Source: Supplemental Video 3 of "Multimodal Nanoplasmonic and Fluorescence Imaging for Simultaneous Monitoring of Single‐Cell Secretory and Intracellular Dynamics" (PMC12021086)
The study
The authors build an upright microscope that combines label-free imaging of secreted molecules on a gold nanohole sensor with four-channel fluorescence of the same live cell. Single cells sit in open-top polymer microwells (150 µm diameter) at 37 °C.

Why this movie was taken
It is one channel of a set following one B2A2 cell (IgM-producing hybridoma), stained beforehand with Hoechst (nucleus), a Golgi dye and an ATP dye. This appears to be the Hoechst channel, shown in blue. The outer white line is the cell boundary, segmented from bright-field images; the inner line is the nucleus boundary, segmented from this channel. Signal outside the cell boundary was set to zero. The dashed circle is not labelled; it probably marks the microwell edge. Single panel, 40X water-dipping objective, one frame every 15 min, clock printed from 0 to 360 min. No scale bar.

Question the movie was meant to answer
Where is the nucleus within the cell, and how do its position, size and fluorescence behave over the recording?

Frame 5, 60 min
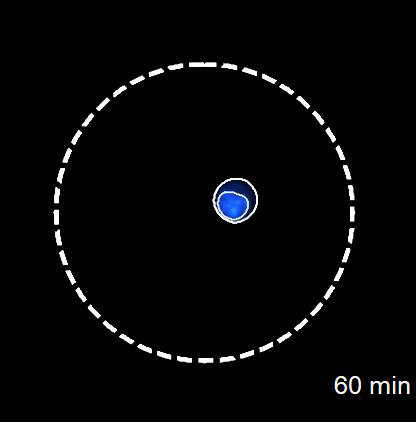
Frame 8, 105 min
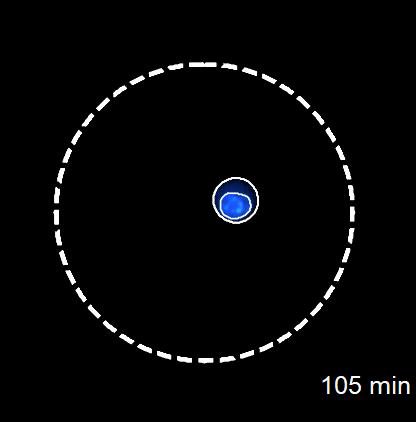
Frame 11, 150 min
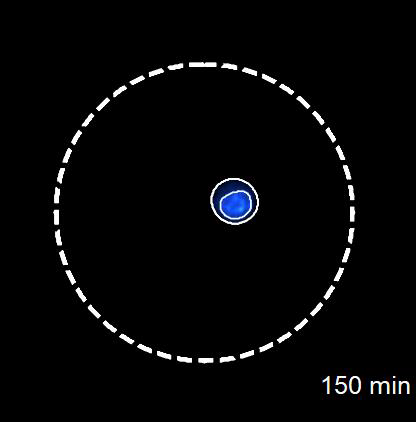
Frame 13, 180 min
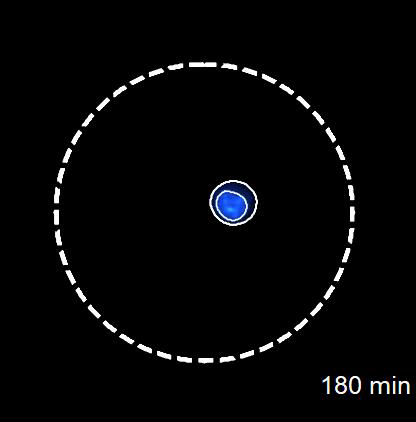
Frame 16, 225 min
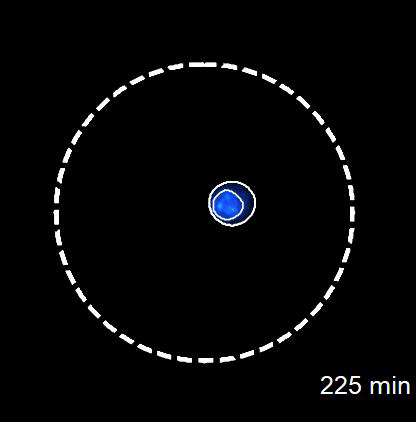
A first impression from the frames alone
Nucleus and cytoplasm turn together in place, one way and then the other, by large angles. Seen: between 105 and 135 min the off-centre nucleus and brightest Hoechst patch swing counterclockwise. From 135 to 210 min the nuclear position, its flat face and the broad cytoplasm swing clockwise by about 110°, while the cell centre moves only a couple of µm if the dashed circle is the 150 µm well. A second clockwise swing follows from 285 to about 345 min. Established: dynein can rotate nuclei in some adherent cells, and weakly attached lymphoid cells can roll or pivot. Inference: an apparently non-migrating secretory cell may keep reorienting its nucleus–organelle axis parallel to the sensor, alternating direction. Successive turns in one sense, followed by reversal, look more like slow active swings than independent jitter, but the sample is one cell. If the secretory side turns with the cytoplasm, the direction of IgM release onto the nanohole sensor could turn too.

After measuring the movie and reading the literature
One antibody-making cell's nucleus swings, cell stays put
In one antibody-secreting cell that hardly moves, the off-centre nucleus swings about 45° one way, then about 95-110° back, with the cell's visible texture turning too; the authors plot this angle but do not call it turning, and its cause is untested.

No dead, fixed or inhibited cell is available, so the cause is untested, and everything rests on one cell. A second cell could not be measured.

In that cell the main swing is real. The off-centre nucleus turns counterclockwise about 42° between 105 and 135 min, then clockwise 93° (109° by the drawn outline) by 210 min. Two measures that ignore nuclear position agree in direction: chromatin texture (+33°, -141°) and unstained bright-field texture (+26°, -98°); for nuclear steps of at least 10° the sign matches in 11 of 11 and 10 of 11. The well wall turns zero in 24 of 24 intervals, and planted rotations are recovered. The cell centre moves only about 1.5 µm.

Several results limit the claim. The Golgi and ATP movies appear to swing in step, but dividing Golgi by ATP within the cytoplasm removes the agreement, so these dyes mostly show where the nucleus is not. The reader's turning cytoplasmic crescent has the same weakness; only bright field shows independently that cell contents turn. In the later swing, 285-345 min, the nucleus turns 70°, chromatin 45° and bright field only 12°. Outside 105-240 min neither texture follows the nucleus significantly. Sizes also differ in the main swing.

The first swing is best read as in-place pivoting of a weakly attached cell with some tilt, about even odds. Rim texture also goes clockwise, though it fits poorly over the full gap, and nuclear offset drops as the turn begins. In the late swing the raw rim stays still while the interior turns, hinting at rotation under the cortex, but removing stationary edge fringes leaves that undecided, and tilt is an alternative.

Slow active swings are not established. One five-step window gives p=0.033, but allowing all window lengths gives p=0.10. Stage travel and medium settling precede each image, so passive pivoting remains open. Secretion does not visibly turn with the cell, though that measure is weak.

The paper already plots this. Figure 2j shows this cell's nucleus and Golgi directions, with the peak at 2.25 h, fall by 3.5 h and later wrap; Figure 2a shows the frames. The text uses the vectors to discuss secretion alignment and never calls it rotation. The Fig S7 image could not be opened. Nearest known is nuclear rotation with cytoplasmic circulation in isolated Caco-2 cells. What is left is one reversing swing in one hybridoma cell: a correct reading of a plotted, undiscussed curve.

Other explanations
A. Nucleus and interior turn under a comparatively still cortex, about 0.25 overall, best for the late swing. For: 285-345 min interior texture -70 to -88°, raw rim about -4°; direct rim match 0.34 at 0° vs -0.02 at the nuclear angle. Against: stationary edge fringes may pin the rim at zero; after removing them correlation is 0.25 at 0° and 0.30 at the nuclear step, undecided; in the first swing the rim turns clockwise.
B. Out-of-plane rolling or tilt as the main cause, about 0.2. For: offset change; chromatin amount differs from nuclear angle; bright-field texture fails to follow the late swing. Against: offset steady at 1.5-2.0 µm during 135-210 min, in-plane chromatin match 0.69-0.93 per step, and no-slip rolling through 100° would need roughly 17 µm of travel (inference).
Separately, the driver: C. passive (stage travel and about 1 s medium settling before each image) versus active cytoskeletal torque: cannot tell, no control.
D. Segmentation, drift or display artefact, under 0.03: mask and contour-free angles agree (r=0.99), wall fixed, label-free channel agrees.
E. IgM release turns with the cell: not supported. Incremental direction is scattered and mostly near-symmetric after 75 min; weak measure.

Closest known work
Nearest, opened (passages): PMC12387757. Isolated Caco-2 cells show nuclear rotation at about 50°/h with cytoplasm circulating the same way, driven by dorsal actomyosin. Same: nucleus and cytoplasmic texture turn in a single cell, at similar speed (here about 75-85°/h during swings). Differs: adherent cells, always clockwise, mechanism tested. Left as new: only that the swing reverses, in one non-spreading hybridoma cell, and that curve is already plotted in the source paper.
PMC10365996 (opened, passages): earlier plasmonic microwells, secretion maps and negligible cell displacement; no cell or nuclear rotation in the passages returned.
PMC6373915 (opened, passages): nucleus-Golgi orientation in fibroblasts during migration; related measure only.
PMC11536124 (opening only): suspension cells rotated deliberately by flow. PMC4802043 (opening only): centrosome tethered to the nucleus in resting lymphocytes.

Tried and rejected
Golgi as an independent marker: failed (Golgi/ATP ratio does not follow the nucleus). Second cell by Gem-mCherry centroid: too noisy, irregular outline. Dashed circle as the 150 µm well: wrong, so the 0.50 µm/px in a check is dropped. Persistence over all window lengths: not significant (p=0.10). Secretion increments following the Golgi axis: not seen. Rim versus interior: undecided. Late swing in bright field: not reproduced (-12° vs -70°). Fig S7 image: could not be opened.

